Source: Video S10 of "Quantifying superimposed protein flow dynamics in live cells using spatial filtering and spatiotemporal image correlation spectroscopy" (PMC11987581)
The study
The authors test whether spatial filtering of fluorescence movies, before spatiotemporal image correlation spectroscopy (STICS), helps to measure protein dynamics at different spatial scales. They use simulations, myosin II in endothelial cells and actin-based podosomes in dendritic cells.

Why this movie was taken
It is the unfiltered recording ("Original Image (OI)") of the podosome system. A human dendritic cell, derived from blood mononuclear cells, transiently expresses LifeAct-GFP, which labels filamentous actin (grey; brighter means more signal). Podosomes are micron-sized actin-rich structures at the adhesion surface, seen here as bright spots. No drug treatment is described. Single panel, confocal, 0.14 µm per pixel; images were registered before analysis. The printed clock runs from 00:00 to 16:30 (min:s) over 100 frames, about 10 s per frame, although the methods state 15 s. Scale bar probably 10 µm (from pixel size and matching figure).

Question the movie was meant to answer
How do the position and the LifeAct-GFP intensity of podosomes behave over time, individually and across the cluster?

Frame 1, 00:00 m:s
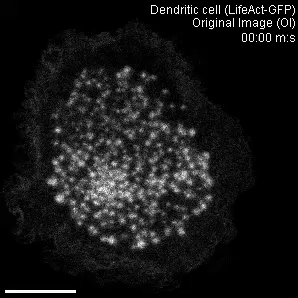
The dendritic cell is gripping its substrate with a single large cluster of podosomes, roughly 200 actin-rich spots in a field about 25 µm across. From other work, each podosome has a core of Arp2/3-branched actin that grows against the ventral membrane, surrounded by a ring of integrins, vinculin and talin. Unbranched filaments carrying myosin IIA link the core to the ring and to neighbouring podosomes. Core polymerisation pushes down while these filaments pull, so a core's actin content can oscillate, over about five to eight minutes on average in other dendritic cells (PMC10202956), letting the cell probe the stiffness and topography beneath it.

LifeAct-GFP reports mainly the cores here; the linking filaments are not resolved, and integrins and myosin are unlabelled. The movie asks whether cores shift, brighten and fade independently or in coordination with neighbours.

At the start the cluster is already assembled, with cores about 1 µm from their nearest neighbour and 1.5 µm apart on average, and a wide, faintly labelled lamella without podosomes surrounds it. Core brightness varies, as expected if cores differ in size or are caught at different phases, and several of the brightest lie at the cluster's edge. One off-centre patch has a diffuse actin haze, either dense interpodosomal actin or out-of-focus actin above the adhesion plane.

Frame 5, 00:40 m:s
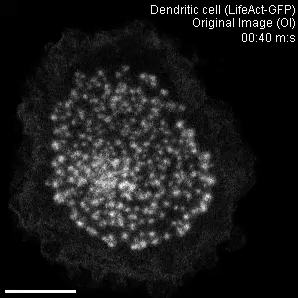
The podosome cluster keeps its footprint while the cores inside it shift and change their actin content, so the cell holds its grip as it remodels individual contacts. Many rim cores, especially along the lower border, stay close to their starting positions, whereas interior cores are harder to match after 40 s.

The changes are local and opposite in sign. A tight group beside the hazy patch becomes distinctly bright by about 30 s and stays so, while a bright group nearer the opposite rim holds for about 20 s and then dims. Several neighbouring cores change together, which fits coupling through the actomyosin links, though cores moving closer or merging could also raise local signal. One rise or fall does not establish oscillation.

The haze persists but becomes less uniform, without settling its origin. Around the cluster, the lamella's margin reshapes: its lobes on the lower left, nearest the haze, draw in by about half a micron while the lower right edges out slightly, probably through separate peripheral actin turnover.

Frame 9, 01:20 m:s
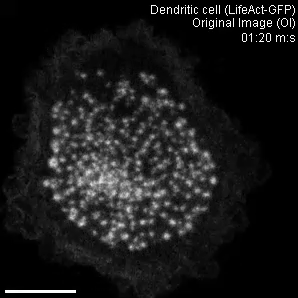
The cell is now loosening its grip along one side while keeping it elsewhere. In the upper part of the cluster, many cores fade between about 00:50 and 01:10, leaving a few isolated cores at the upper rim and a dark gap just inside it. Actin disassembly in those cores is probably outpacing Arp2/3-driven assembly. A local lift of the membrane out of focus could look similar, but nearby cores that stay bright argue against a uniform focus shift. The footprint, which I called stable, is therefore thinning locally.

The bright group beside the haze stays prominent until about 01:00, then blends into its surroundings by 01:20. This completes one rise and fall within roughly a minute, compatible with an oscillation but equally with clustered cores dispersing. Further inside, some cores line up in short chains, perhaps along linking filaments.

Meanwhile the lamella pushes out toward the lower left and right, its edge becoming lobed and folded, consistent with ruffling.

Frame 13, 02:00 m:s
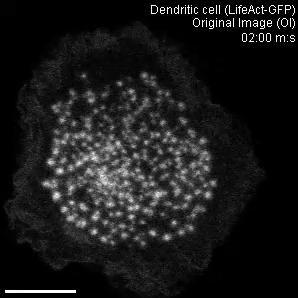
The cell is rebuilding part of the contact it had lost, so the upper-side loosening was not a steady withdrawal. The gap inside the upper rim fills with modest cores by 01:50, through new actin nucleation, regrowth of dim cores or inward movement of neighbours; at 10 s per frame these cannot be separated. Turnover continues beside it, as one isolated upper-rim core fades over about 20–30 s while a nearby pair persists, so neighbouring podosomes need not share a fate.

Deeper in the cluster, a small focus on the inner side of the haze brightens by 01:40, holds, then dims slightly by 02:00. The haze itself loosens from a compact band into a broader, patchier zone reaching toward the upper side. A dark space opens between it and the lower-left rim, where cores now stand apart, perhaps because local actomyosin tension rearranged them. The lamella keeps remodelling, drawing in at some lobes and advancing at others.

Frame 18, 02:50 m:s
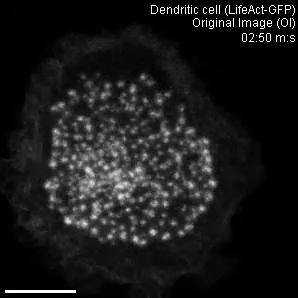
The cell keeps its overall grip but shifts actin within the cluster, so its strongest core signal moves to a new place. The hazy patch is still broad and rounded at 02:20. From 02:30 its upper part resolves into separate modest cores, while a band of bright, crowded cores builds along its lower and inner side by 02:40 and persists to 02:50. Local core growth, cores drawing together, or both could produce this. Resolution into distinct cores suggests that at least part of the haze was closely packed podosomes near the adhesion plane, though out-of-focus actin could still contribute.

Elsewhere, the refilled upper cores persist, but a sparse strip opens between them and the main cluster, and cores border small actin-poor spaces on the opposite side. Uneven actomyosin tension could cause this spacing, as could selective core loss. Most lower-rim contacts persist, some with brighter cores. The lamella looks fainter and smoother, but image noise falls too, so I would not infer actin loss there.

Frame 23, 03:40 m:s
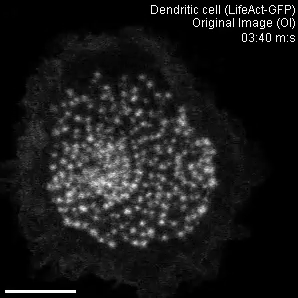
The cell is gathering actin back into a compact domain within the cluster while individual foci there rise and fall. The bright band from 02:50 gives way to a rounded, crowded patch by 03:20, bordered toward the cluster centre by a curved row of cores and a thin actin-poor gap. Uneven actomyosin tension could align cores this way, but myosin is unseen.

Inside the patch, two foci grow conspicuous by 03:10–03:20, then fade sharply by 03:30. Actin may have built up and disassembled, or neighbouring cores briefly merged and separated; one cycle is not an oscillation. The haze's return weakens my earlier suggestion that it was resolving into separate podosomes, although noise at 03:40 also blurs its texture.

Elsewhere, cores repopulate the actin-poor spaces beside the patch and near the opposite rim, while several upper contacts on the haze side dim. A short chain forms beyond the patch by 03:30 and persists. Much of the lower rim holds, so the cell reorganises its interior without giving up its overall footprint.

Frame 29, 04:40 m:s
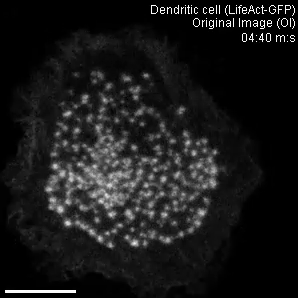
The cell loosens its central actin patch and clears podosomes from an area beside it, while keeping most of its lower rim. From about 04:00 the curved row of cores on the patch's upper inner side breaks up, and an actin-poor space opens there and widens through 04:40, bordered on its far side by a sparse arc of cores. Cores may be disassembling faster than new ones nucleate, or tension may be drawing them toward the margins; probably both. The nearby tight rim group also thins to one prominent core.

The compact patch becomes an irregular mesh of small foci and short strings. This again favours densely packed cores as part of the haze, though lower noise helps resolve them. At the same time a second crowded domain, which has been building at the right rim since about 03:00, peaks near 04:00–04:10 and starts to loosen by 04:40, so crowding is not confined to the central patch. Below that patch, toward the left rim, one core brightens by 04:00–04:10 and fades by 04:40, a single rise and fall. The lower-right rim cores form a more continuous chain, while the lamella keeps a blunt point on the right.

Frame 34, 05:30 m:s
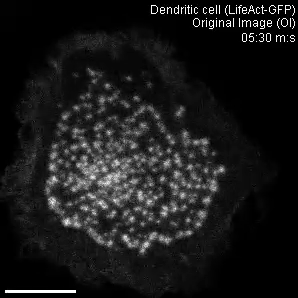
The cell is drawing its upper contacts into a tighter cluster while refilling the interior space it had just cleared. The actin-poor area beside the central patch shrinks from about 05:00 and is largely occupied by modest cores by 05:30, through new nucleation or inward spread of neighbours. Like the earlier upper gap, it was temporary.

The sparse arc bordering that space becomes a nearly straight, closely spaced chain by 05:00–05:20, now marking the cluster's upper-right boundary. The lower and left rim cores also join into more continuous rows. Tension along linking filaments could align them, though added cores would also close the gaps.

Beyond this boundary, the outlying upper cores thin out. One brightens at 05:00–05:10, then nearly vanishes by 05:30, while an isolated core outside the chain persists, again arguing against uniform defocus. The central patch condenses around 05:00, then spreads into an elongated band; rising noise obscures its individual cores.

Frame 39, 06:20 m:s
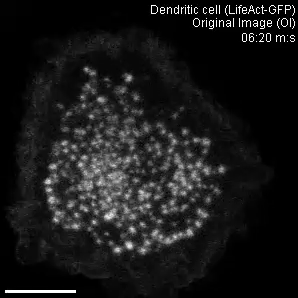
The cell is dismantling the chains it had just built along its cluster boundary, so these alignments are short-lived. The straight upper-right chain loosens by 05:50 and has broken up by 06:00, leaving separate cores along a boundary set slightly further inward. The lower-left row also breaks into small, spaced cores by 05:50, and an actin-poor pocket opens behind it by 06:20. Lost tension along linking filaments or core disassembly could explain both; myosin is unseen. The lower-right rim chain persists, so the change is regional.

The isolated core outside the upper-right chain fades, whereas one at the top brightens from 05:40 and stays bright as others reappear below it. The upper thinning I described was therefore temporary.

Inside, the hazy patch gathers around 05:50–06:00, then spreads toward the lower rim. An actin-poor gap opens on its right from about 05:50, while cores beyond crowd together by 06:10, through convergence, local growth or both. Beside the new lower-left pocket, a compact focus brightens by 06:00 and persists.

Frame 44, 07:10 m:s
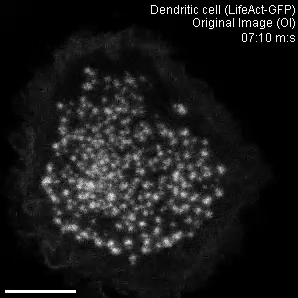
The cell rebuilds contacts along one edge while taking others down, so the cluster boundary keeps turning over. Beyond the upper-right boundary, faint foci nearly vanish by 06:30. One core then reappears by 06:50 and enlarges through 07:10, a rise over about 30 s that fits fresh Arp2/3-driven assembly. It lies near the isolated core that faded earlier, so the cell may be reusing an adhesion site. The formerly bright top core dims meanwhile, again arguing against uniform defocus.

New or shifted cores close the gap in the lower-left rim, making a nearly continuous row by 06:50. An actin-poor strip clears behind it by 07:10, perhaps as tension draws cores to the margin. The pocket behind the left rim partly refills, and the crowded right-hand cores space out.

Within the hazy patch, the compact focus I called persistent fades by about 06:40, and others brighten further up by 06:50–07:00, so these actin peaks are short-lived. The lower-left lamellar lobes draw in.

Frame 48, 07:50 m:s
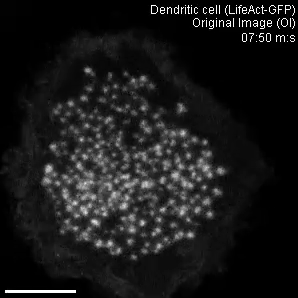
The cell spreads its interior podosomes more evenly, dispersing the crowded patch while local actin peaks keep rising and falling. The upper part of the patch thins from about 07:30 and by 07:50 consists of modest, separated cores, while a looser crowded zone remains toward the lower rim. Disassembly of some cores and outward movement of others could both contribute; lower noise at 07:50 also sharpens them. One focus in the patch's left part strengthens by 07:30, holds to 07:40, then breaks up into weaker spots.

An actin-poor gap opens on the upper inner side between 07:40 and 07:50. In the cleared strip behind the lower-left rim, by contrast, a core appears faintly at 07:20 and strengthens through 07:50, probably by fresh Arp2/3-driven assembly, while the adjoining rim row breaks up again. The regrown core outside the upper-right boundary shrinks after 07:20 but survives, so loss of actin need not dissolve a podosome. The lamella pushes out on the left by 07:40.

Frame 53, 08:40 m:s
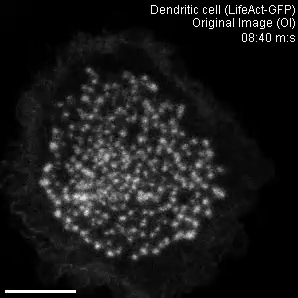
The cell gathers actin back into its interior patch while drawing its left and lower-left contacts into a single file, so the even spacing of 07:50 was brief. From 08:20 a short, bright row of crowded cores builds in the patch's lower-left part, and by 08:30 a second dense group forms near its upper end; both persist to 08:40. Core growth, convergence or both could explain them.

The left and lower-left rim becomes a nearly continuous chain from 08:20, with a sparse strip behind it, probably as tension draws cores outward while others disassemble. The core that strengthened in that strip stays bright until about 08:20, then fades by 08:30: slow build-up, faster loss.

To its right, a gap opens by 08:00–08:10, and by 08:40 a curved row of cores borders what remains. Beyond the upper-right boundary, new or shifted cores join the surviving outlier from 08:20, while several upper-left cores dim, so the cell exchanges contacts around its edge.

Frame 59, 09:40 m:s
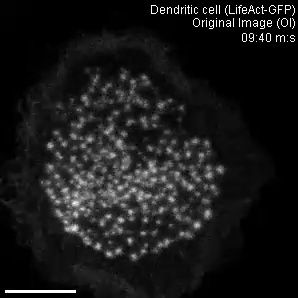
The cell is splitting its podosome cluster, clearing an interior area that partly separates the upper contacts from the main body. The small upper-inner gap enlarges from about 09:00 and by 09:40 reaches toward the upper-right boundary, leaving a notch there. Cores along its lower side form a crowded band toward the cluster centre, so some may have been drawn out of the gap while others disassembled; uneven actomyosin tension could do this, but myosin is unseen.

The bright lower-left row disperses by about 09:00, and cores refill the sparse strip behind the left rim by 09:10–09:20. A pocket in the lower interior also opens at 09:00, then largely refills by 09:40. Such spaces therefore seem to be transient.

Beside the large gap, a curved strand visible by 09:10 thickens into a broad, diffuse spot by 09:30, perhaps merging cores. On the right rim, one elongated contact fades as its neighbour strengthens, while most of the lower rim holds.

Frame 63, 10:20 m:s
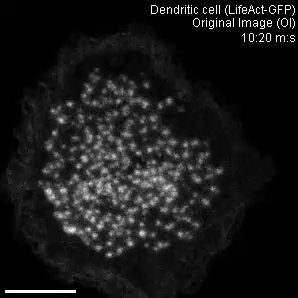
The cell is reversing the split I described: the upper contacts and main body reconnect as modest cores reoccupy the inner part of the clearing from about 09:50, leaving only a small pocket by 10:20. New nucleation and inward spread of neighbours could both contribute. The notch at the upper-right boundary stays open, so recovery is regional.

The broad spot beside the clearing brightens until about 10:00, then weakens and breaks up by 10:20, probably through actin disassembly or separation of merged cores. Actin-rich foci crowd together right of centre by 10:10, while the lower-left bright patch loosens.

The lower rim, usually the steadiest, now weakens on one side: cores along its lower-right arc fade from about 09:50 and its lowest point thins, while a lower-left rim contact stays among the brightest in the cluster. Upper-left contacts meanwhile re-form over about 20 s, which argues against uniform defocus. One left-rim core brightens by 09:50, holds to 10:10, then dims, another single rise and fall. The left lamellar lobe draws in.

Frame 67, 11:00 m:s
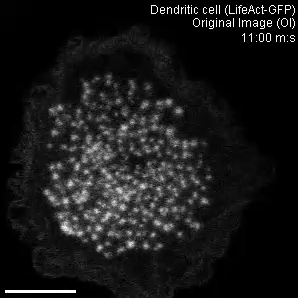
The cell moves its crowded actin domains again, trading density right of centre for new foci further left. The right-of-centre band loosens from about 10:30 into mostly separate cores by 10:50. A compact patch builds on the upper left of centre by 10:40–10:50 and persists to 11:00, while a tight group condenses near the left rim at 11:00. Cores may be converging there, adding actin, or both; rising noise at 11:00 hides individual cores.

In the refilled upper-right interior, cores form a ring around a small actin-poor space by 10:40, which is less distinct at 11:00. Uneven actomyosin tension could produce such arrangements, though myosin is unseen.

At the notch, a barely visible outlying core strengthens from 10:30 to become prominent by 10:50, probably through renewed Arp2/3-driven assembly. Meanwhile several upper cores and the outermost right contact fade. The lower rim's weakening is not a general withdrawal: its lower-right arc stays sparse and its lowest core dims by 10:50, but neighbours toward the lower left hold or brighten. The lamella extends at the lower left.

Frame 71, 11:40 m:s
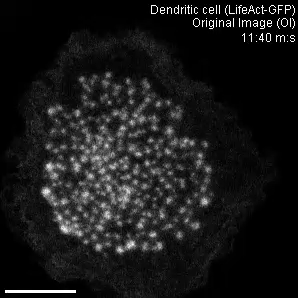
The cell spreads podosomes back through its interior while concentrating actin in contacts along its sides. Modest cores fill the central actin-poor space between about 11:10 and 11:30, by new nucleation or inward spread of neighbours. The tight group near the left rim loosens by 11:20, so that condensation was brief, and the upper-left patch spreads into a looser, grainier zone. Actin instead gathers in a compact focus just below centre, distinct by 11:10 and still present, though less uniform, at 11:40.

A short straight string of cores forms in the upper right by 11:30 and persists, perhaps aligned by linking filaments under tension, though myosin is unseen. The prominent outlier at the notch weakens from 11:20 into a diffuse pair, completing one rise and fall in about a minute. Right-rim cores meanwhile join into a fuller arc and two left-rim contacts brighten, so the loss at the notch is local. The left lamella advances and its lobed margin smooths.

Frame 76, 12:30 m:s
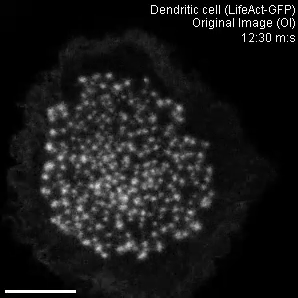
The cell shifts its crowded actin domain from the upper-left interior toward and below centre, while swapping contacts around the rim. The compact focus below centre loosens by 12:00 as the upper-left patch stays dense, then that patch thins from about 12:20 into modest, separated cores. By 12:30 a brighter crowded zone has re-formed below centre and extends rightward. Cores may have moved together, but assembly in one region and disassembly in the other would look the same.

An actin-poor pocket opens right of centre by 12:00 and is largely refilled by 12:30, again transient. The straight upper-right string breaks up by 12:20, while the diffuse pair at the notch sharpens into distinct bright cores, so that site is reused.

At the upper-left rim, one contact becomes a small cluster by 12:10. The bright lower-left contact fades after 12:00, while cores appear slightly further out along the lower rim, probably new adhesions. The left lamella folds by 12:00 and its margin becomes lobed again, so its smoothing was brief.

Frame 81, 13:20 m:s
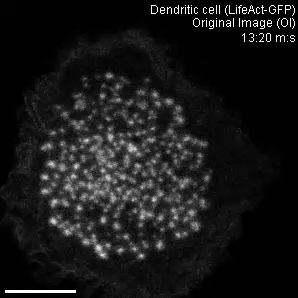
The cell takes down its newest upper-left contacts while its crowded interior domain moves back up toward the centre. The small upper-left cluster that formed by 12:10 weakens from 12:40 and is almost gone by 13:00, so as a cluster it lasted under a minute, although one of its cores had already been bright at about 11:40. Faint cores remain slightly inward, so actin disassembly and some inward displacement are both possible. The adjacent lamella shows thin linear folds by 13:10–13:20, perhaps because its membrane is less anchored there, though ruffling could arise independently.

The crowded zone below centre holds until about 12:50, then becomes diffuse and spreads, while an actin-poor space opens between it and the lower rim from 13:00. Density rises again left of centre by 12:50, and a compact focus nearer the centre brightens at 13:10 and persists.  Assembly in one area with loss in another would look the same as movement.

The cores recently added along the lower rim mostly persist, and a lower-left pair brightens by 13:00, so retraction is local.

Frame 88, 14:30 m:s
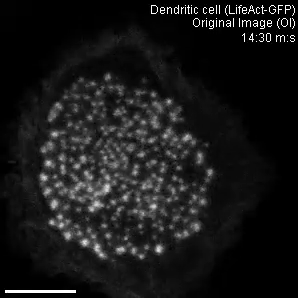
The cell re-anchors its upper-left side while its crowded interior patch breaks into much weaker foci. Cores reappear along the upper-left rim by 13:40 and form a bright, elongated contact by about 14:00 that persists to 14:30, with modest cores filling in behind it. The loss I described there was therefore temporary, and the new contact stands within about half a micron of the earlier cluster. The actin-poor space inside the upper-right boundary also fills.

The compact focus near the centre holds to about 14:00, dims at 14:10 and is lost by 14:20. A thin curved strand borders the patch at 14:10 and a straight one flanks it at 14:20. Both are gone by 14:30, leaving fine, weak foci. The strands may be briefly bundled linking filaments, though a membrane fold or out-of-focus actin would look similar. Below and left of them, a bright focus seen by 14:10 becomes part of a crowded curved band by 14:30, through core growth, convergence or both. Most of the lower rim holds.

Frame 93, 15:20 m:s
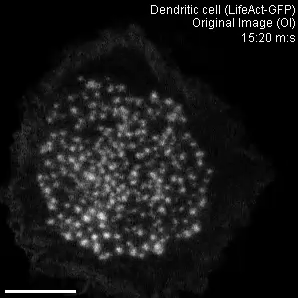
The cell gives up its upper-left anchor again and disperses its crowded interior band, shifting its strongest actin cores toward the lower rim. The elongated upper-left contact thins by 14:50 and is reduced to faint spots by 15:00, so this re-anchoring was also brief. An actin-poor strip opens on its inner side and persists. At the top, a bright core fades as others just to its left strengthen from 14:50, an exchange that argues against uniform defocus.

The curved band left of centre loosens by 14:50 and gives way to separate cores by 15:00. Below it, two cores stand out by 15:10 and stay bright, through fresh Arp2/3-driven assembly or merging. The weak central foci, with a short strand beside them at 14:40, are replaced by modest, more distinct cores by 15:00.

Several left-rim cores dim and a pocket opens behind them by 15:10, while most of the lower rim holds. The left lamella becomes folded, consistent with ruffling, without a net advance.

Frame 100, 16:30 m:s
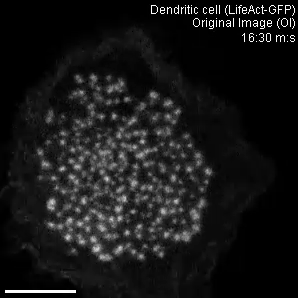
The cell spreads actin back through its interior while rebuilding contacts along its upper and left margins. Around 15:30–15:40 cores crowd into a band left of centre, with a sparser area to its right, and the two bright lower-left cores dim. The band loosens by 16:00, crowding shifts toward the lower interior at 16:10–16:20, and more even, separate cores remain at 16:30. Convergence or staggered assembly and disassembly could explain this.

A pocket inside the lower rim opens by 16:00 and refills within about 30 s. From 16:00 the top contacts sharpen slightly further out, a left-rim core becomes prominent by 16:10 and persists, and an upper-left contact returns, so that loss was again temporary. A short chain right of centre lasts from 16:10, perhaps along linking filaments.

Over the whole movie, the cluster largely keeps its footprint while cores turn over. Core intensities are weakly correlated between close neighbours (mean r about 0.15 within 1.2 µm, fading to none beyond 3 µm). That fits short-range coupling, mechanical or through shared actin, but neither a common oscillation period nor travelling waves is established.

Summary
The dendritic cell holds its substrate with one cluster of roughly 200 podosomes, whose actin cores LifeAct-GFP reports. From other work, Arp2/3-driven assembly pushes each core against the membrane, while actomyosin filaments pull on its adhesion ring and link it to neighbours. Throughout the movie, the cluster roughly keeps its footprint and core number while its contacts turn over; about half of the core pattern's non-chance overlap is lost in two minutes and nearly all in ten to fifteen. Upper cores fade by 01:10 and partly return by 01:50. A hazy, crowded interior patch is compact at 03:40, loosens by 04:40 and is dispersed by 07:50; a second crowded domain at the right rim peaks near 04:00 and again around 06:00. Weaker crowded domains later form at changing sites, including around 08:40, 12:30 and 15:40. An interior clearing grows until 09:40, then mostly refills by 10:20. Upper-left contacts are lost by 13:00, return from 13:40, fade by 15:00 and return again from 16:00. Lower-rim contacts persist more, but the lower-right arc thins from 09:50 and stays sparse for about two minutes. The cell thus seems to keep its grip by replacing contacts locally, without wholesale detachment. The lamella remodels throughout, extending about 2 µm at the right and drawing in about 2 µm at the upper left.

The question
The movie answers it partly. Individually, cores that can be followed shift by only about 0.2 µm in a minute and brighten or fade over tens of seconds to about a minute; the upper-right outlier strengthens at 06:40–07:00 and again at 10:30–11:00. Across the cluster, changes are regional: cores crowd (03:40, 08:40), disperse (07:50) and form transient chains (05:20), while other regions change differently. Core intensities are weakly correlated between neighbours (mean r about 0.15 within 1.2 µm, 0.07 at 1.2–2 µm) and uncorrelated beyond about 3 µm, which suggests short-range coupling without cluster-wide synchrony and agrees with other dendritic cells (PMC5062568). Cores followed for over 8 min show no shared period, but the movie spans only two or three of the five-to-eight-minute cycles reported elsewhere (PMC10202956). Frame-to-frame displacements show little directional persistence; other work found directional actin flows with time-window STICS (PMC5062568), so this does not rule them out. Crowded interior cores are hard to follow at 10 s intervals, movement resembles staggered assembly and loss, and the clock–methods mismatch leaves rates uncertain. STICS is still needed.

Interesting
1. The cell appears to reuse an adhesion site: beyond the upper-right boundary, a core fades and reappears within about half a micron of the same place (05:30, 07:00, 11:00, 12:30), almost vanishing near 06:30 and 10:20. Adhesion proteins might remain after actin is lost. I am fairly sure of the recurrence, but unsure of the cause. Imaging LifeAct with vinculin or talin would test whether a ring persists.

2. The cell opens actin-poor spaces, often bordered by curved rows of cores, that commonly refill within about a minute (05:30, 10:20). Local contraction could clear them, as could selective disassembly. The spaces are clear; their cause is a guess. Myosin IIA imaging, core tracking and acute ROCK or myosin inhibition would help separate these.

3. The rim is not uniform. Cores on the lower, left and right rims stand out more from their surroundings than interior ones and tend to keep their positions longer (about 77–83% still matched after 60 s, against 73–75% inside), whereas upper-rim cores are dim and turn over fastest (65%). Interior cores are not dimmer in total signal, because haze adds to them. The steadier edge might carry more sustained tension or sit nearer the more stable part of the cell. I am fairly sure of the contrast, less of the lifetimes, because crowding hampers interior tracking. Faster super-resolution tracking and traction or protrusion-force measurements would test it.

